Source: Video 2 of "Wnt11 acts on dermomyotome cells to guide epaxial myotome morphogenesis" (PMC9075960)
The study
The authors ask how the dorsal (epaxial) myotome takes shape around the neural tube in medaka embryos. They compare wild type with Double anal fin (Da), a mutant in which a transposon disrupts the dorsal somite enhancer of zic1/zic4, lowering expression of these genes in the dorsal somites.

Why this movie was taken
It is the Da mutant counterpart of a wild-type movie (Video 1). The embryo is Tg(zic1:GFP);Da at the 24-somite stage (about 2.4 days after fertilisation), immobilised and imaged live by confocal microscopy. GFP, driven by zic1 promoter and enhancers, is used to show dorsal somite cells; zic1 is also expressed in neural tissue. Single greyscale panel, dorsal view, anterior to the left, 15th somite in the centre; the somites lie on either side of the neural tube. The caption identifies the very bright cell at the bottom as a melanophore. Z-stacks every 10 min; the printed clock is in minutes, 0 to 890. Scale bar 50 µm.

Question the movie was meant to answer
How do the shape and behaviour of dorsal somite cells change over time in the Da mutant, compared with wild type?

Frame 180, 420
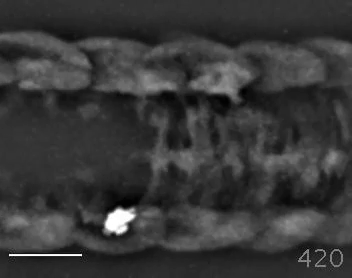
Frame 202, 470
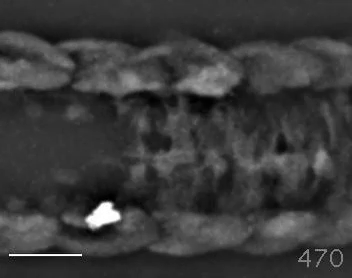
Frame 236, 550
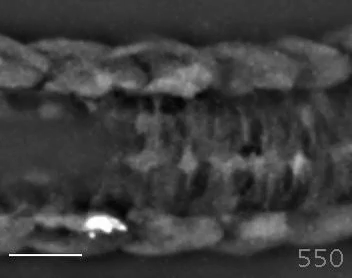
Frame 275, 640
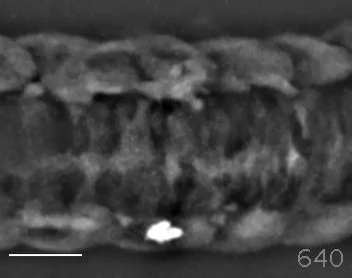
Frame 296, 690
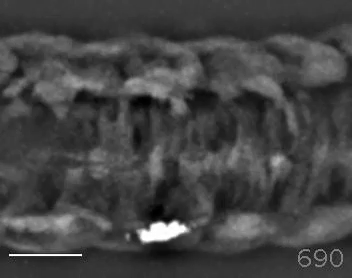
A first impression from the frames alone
One somite corner protrudes repeatedly, and its protrusions last longer each time. Seen: the same corner makes a peg at about 390-430 and loses it by 440, makes a small point at about 500-540, then makes a peg from about 590-620 that stays attached to 890. Reach stays near 10 µm. Inference: with lowered Zic1/Zic4, cells may still start protrusions but be slow to stabilise them through adhesion, polarity or matrix. Onset, lifetime and length would then be separable steps, which a simple count of protrusions would miss. Overlap with neural strands may inflate the late peg.

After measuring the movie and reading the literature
A mutant somite corner pushes out, retracts, retries
In one fish mutant embryo, one muscle-block corner makes two small protrusions that come and go before a larger, lasting one forms slightly further back; the authors already show the first two in a figure and call such protrusions transient.

The test that would decide the first reader's idea, following single labelled cells in several Da and wild-type embryos, cannot be run on these movies, and the one comparison that could be run, neighbouring sites, came out against it.

Dorsal dermomyotome cells at the somite tips send protrusions toward the top of the neural tube. In the Da mutant these are reported to be late, fewer and transient. The first reader singled out one corner of the brightest upper somite and said it protrudes three times, each time for longer.

The on-off behaviour is seen, at 1 corner of 1 embryo. Reach is at most 2.1 µm during 300-380 min, rises to about 6 µm at 420-430, falls back by 440, and rises to about 5.5 µm at 520 min within a 500-550 min episode. A larger peg follows, 9-14 µm long at 650-750 min, visible to 890 min. Two details fail. Reach is not constant: the first two are 'small' and the last 'large' by the paper's 8 µm criterion. And the late peg grows from a spur at 590-600 min, some 5-10 µm posterior; the early site is nearly flat at 600-620 min while the new site rises. The shift could not be verified against the somite's own edge. The peg looks nearly detached at 680 min and later merges with neural strands.

'Longer each time' rests on three episodes at 10-min sampling, the last censored. Four upper-row sites were traced with one measure. Only the target has early on-off episodes. Large projections begin at about 600-700 min at 3 of 4 sites, and the posterior neighbour's block jumps to 12-18 µm at 700 min without an earlier episode. Against this, its baseline is raised, neural strands confuse the posterior corner, and the fourth site gains little until 810 min. A delayed, roughly row-wide start of large protrusions fits best; cause and mechanism are untested.

In the wnt11 morphant one corner also protrudes, retracts and protrudes, but retracts again. In wild type, gaps at 90 and 120 min coincide with view jumps. Neither shows lengthening (0 of 2, by eye).

The main part is published. Figure 3K and Figure 3-figure supplement 1E are extracted from this time-lapse; their Da panels labelled 90-240 min match by eye the flipped movie at 420-570 min. Other protrusion figures give counts or single times, not lifetimes. What remains unpublished is one later, longer peg. This is a known example with an overread trend.

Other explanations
(a) One cell or site stabilises gradually over repeated attempts, the first reader's reading (about 12%). For: durations in rising order at 1 corner. Against: n = 3 with a censored end, site shift, a neighbour block with no measured earlier episode, and a morphant corner that retracts again.
(b) The late peg is partly a neural or crest cell or strand in projection, or a cell leaving the somite (about 15%). For: nearly detached at 680 min, merges with strands after about 760 min. Against: bright and continuous with the somite in most frames from 620 to 720 min.
(c) Focus, display or filter artefact (about 5%). Methods: Image Stabilizer and FFT bandpass filter, which can explain dark halos that sharpen pegs. Against: somite body keeps its look and brightness from 400 to 580 min while the peg comes and goes, and the authors arrow the same events.

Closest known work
Nearest: PMC9075960 (source, opened). Same movie, same corner, episodes 1 and 2 shown; delayed and transient protrusions reported. Left as new: only the later, longer, slightly posterior peg and the reach-against-time measurement, at one corner of one embryo.
PMC6365057 (opened at protrusion passages): zebrafish fz7a/b mutants form 0.14 versus 0.33 lamellipodia- or pseudopodia-like protrusions/cell/min; a formation-rate deficit, no lifetime series in the passages read. PMC3966816 (opened by word search, no match for protrusion, filopod or lamellipod): chick Wnt11 and oriented migration from the dermomyotome lip. PMC10336567 (opened by word search): medaka protrusion-imaging protocol citing the source. PMC4167701 (abstract opening only): filopodial adhesions mature only with local lamellipodial activity, in cultured fibroblasts. Ulrich 2003, De Calisto 2005 and Matthews 2008 known only as cited by the source, not opened.

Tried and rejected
Could not be run: single-cell identity, 3D position, 1-min sampling, a second Da movie. Came out against the trend: neighbour sites in the same row. Free phase-correlation registration failed on periodic somites; replaced by limited-shift matching. First edge tracing ran into neural strands after about 730 min; replaced by a connected-component measure up to 750 min. Site shift against the posterior somite edge: edge finder jumped by up to 16 px, not relied on. Artefact as the cause of the early pegs: rejected. Wild type as a clean contrast: only partly usable because of view jumps, and no reach measure was made in Videos 1 and 5. Videos 3 and 4 (wild type, 4.5-5.5 dpf) not used. Progressively longer protrusion lifetimes at one site in somites: not found in searches.

